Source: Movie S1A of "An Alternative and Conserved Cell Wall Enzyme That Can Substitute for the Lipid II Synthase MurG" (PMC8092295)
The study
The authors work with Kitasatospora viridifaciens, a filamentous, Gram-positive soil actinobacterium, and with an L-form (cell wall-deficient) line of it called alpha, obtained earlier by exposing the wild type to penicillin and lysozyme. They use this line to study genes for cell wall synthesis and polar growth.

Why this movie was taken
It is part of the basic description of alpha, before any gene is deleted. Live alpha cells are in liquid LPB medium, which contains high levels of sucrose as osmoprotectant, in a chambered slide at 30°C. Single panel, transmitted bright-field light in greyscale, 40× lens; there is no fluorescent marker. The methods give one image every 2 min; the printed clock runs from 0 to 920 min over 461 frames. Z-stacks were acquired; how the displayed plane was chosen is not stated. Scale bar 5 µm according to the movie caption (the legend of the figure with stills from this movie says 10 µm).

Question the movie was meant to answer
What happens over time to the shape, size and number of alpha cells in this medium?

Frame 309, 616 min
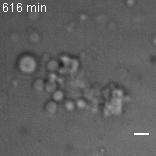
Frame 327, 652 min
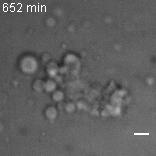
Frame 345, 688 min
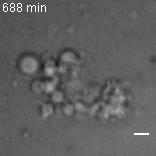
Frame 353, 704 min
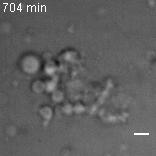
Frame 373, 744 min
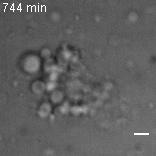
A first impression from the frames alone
One presumed offspring enlarges steadily to about 5 µm without ever lobing. Seen: this pale sphere is roughly 3-3.5 µm wide at about 604 min, about 4 µm at 704 min and about 5 µm at 920 min. It keeps a smooth outline while sister bodies tubulate, lobe or burst. A sphere widening from about 3.4 to 5 µm roughly triples its volume. This is among the clearest evidence in the movie for a growing daughter, and a second case, besides the left cell, of enlargement without deformation. Inference: volume may keep pace with surface in some daughters. Its low contrast also allows swelling with dilution of the cytoplasm, or a plane offset.

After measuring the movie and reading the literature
A wall-less bacterial daughter widens without changing shape
One small round body left beside a dividing wall-less bacterium reached roughly four times its volume in about five hours and stayed smooth until filming ended, while at least two of its neighbours changed shape.

The decisive test, whether the cell gains mass, cannot be run on this movie. What can be tested is size and shape.

Seven small bodies lie beside the lysed mother at about 604 min. Four could be followed and all four enlarge over the next hour and a half; three could not be scored. One of the seven, the pale sphere picked by the first reader, is seen to pass 5 µm and remain smooth to the end. Three fits put it at 3.2-3.4 µm at 604 min and 5.2-5.4 µm at 920 min, about fourfold in volume. Its whole outline is round once it parts from its neighbour (aspect 1.02-1.03). A sister that lobes gives clearly larger outline residuals in most frames.

The growth is not steady. Volume doubles in about 100 min, then slows sharply after roughly 840 min, and the body was already widening from about 2 µm at 442 min.

Optics do not explain it all. The first and last frames look alike but differ 1.55-fold in diameter, whereas defocus in Movie S1B changed a fitted radius by about 15%. A reference cell read a constant size until about 440 min, then gained about 15% as it paled and its outline was lost.

Growth is still an inference. The rim is sharper at the end than at the start, where fourfold dilution should have weakened it. But during the fastest widening the rim and core both faded, recovering only later. A height change or temporary dilution fits that too, so I put growth at about 70% and swelling at about 22%. Descent from the mother is also inferred, since the body is followed securely only from about frame 204.

The idea that volume keeps pace with surface is untested. Surplus membrane could be stored inside, and Fig S1 shows an alpha cell with internal vesicles. Two sisters deformed after reaching about 4 µm, so this sphere may simply be late.

The passages read in the paper describe mother deformation, release of progeny and lysis, not growth of single progeny. Fig 1C shows the sphere unmarked. The nearest known result is in Listeria, where L-forms that stop making vesicles keep enlarging for hours. What remains new is one size curve for one alpha body, an ordinary instance of a known behaviour.

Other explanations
1. Passive swelling with dilution as the main cause, about 22%. For: the sphere is paler than its sisters; core and rim fade during the fastest widening; the reference cell widens about 15% while paling before its outline is lost. Against: rim and core recover by the end while size stays high; the change is fourfold in volume and slows without bursting. Not excluded.

2. Focus or height change as the whole cause, about 5%. For: core tone changes mid-way. Against: a visible defocus in S1B alters a sphere's fitted radius by about 15% (43 to 36 px), and the reference-cell drift is also about 15%, both below 55-63%. Focus may well shape the dip and the local rate.

3. Fusion with the touching neighbour, about 3%. For: bright contact zone f376-445. Against: largest change between 6-min samples 0.21 µm, and the bodies part intact at f446-452.

On a separate axis (descent): an unrelated drifting vesicle, about 15%. For: many particles drift through. Against: continuous position from about f204 beside the mother's beads.

On a separate axis (why no lobing): a distinct non-lobing kind of daughter, under 10%. With 1 of 7, and at least two sisters (C, D) deforming only after reaching about 4 µm, ordinary variation or delay is enough.

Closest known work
Nearest: PMC5123018 (opened), Listeria L-forms. Its time lapse found that individual cells stopped producing vesicles but continued to increase in size for several hours. Same: wall-less cells enlarge without proliferating. Differs: species, and those cells carried internal vesicles. Left as new: a size curve for one K. viridifaciens alpha body, n = 1.

PMC7582836 (opened): review of protoplasts and spheroplasts enlarging without division, to 6-7 µm without vacuoles in one species and over 15 µm in others. Differs: artificially stripped cells that do not divide.

PMC7434903 (opened): B. subtilis L-forms, division driven by excess surface; length doubling 55 min in narrow channels, 6-8 h (optical density) in liquid. The about 100 min volume doubling here is a different measure in another species.

PMC4244569 (opened): C. glutamicum L-forms deform and release daughters; no non-lobing daughter found in the passages read.

PMC4510147 (opened): B. subtilis protoplasts show limited growth in channels without L-form shape change, and often lyse.

PMC6279842, PMC9500057, PMC7760116 (opened): variable S-cell sizes, internal vesicles and the area/volume mechanism in this organism or field; no single-daughter growth curve in the passages read.

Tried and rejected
A sigmoid-disc fit was unstable beside the bright neighbour (diameters to 9 µm) and its doubling times were discarded. The first tracker collapsed on the faint body before f261, so early sizes come from the reverse edge track. Extending the history to a 1.2-1.5 µm bead at f176-200 is not secure. The S1B sphere's rise from 29 px at f35 was not used as growth because focus changes with it. Daughters B, F and G could not be fitted; the top-left sphere (4.0-4.1 µm, flat from f430) and the right-hand sphere (2.3 to 3.8 µm, noisy) are of unknown origin and not counted as daughters. My first statement that rim contrast simply rises with size was wrong: it falls during f363-411. The first claim that the reference cell is constant holds to about f220 only.

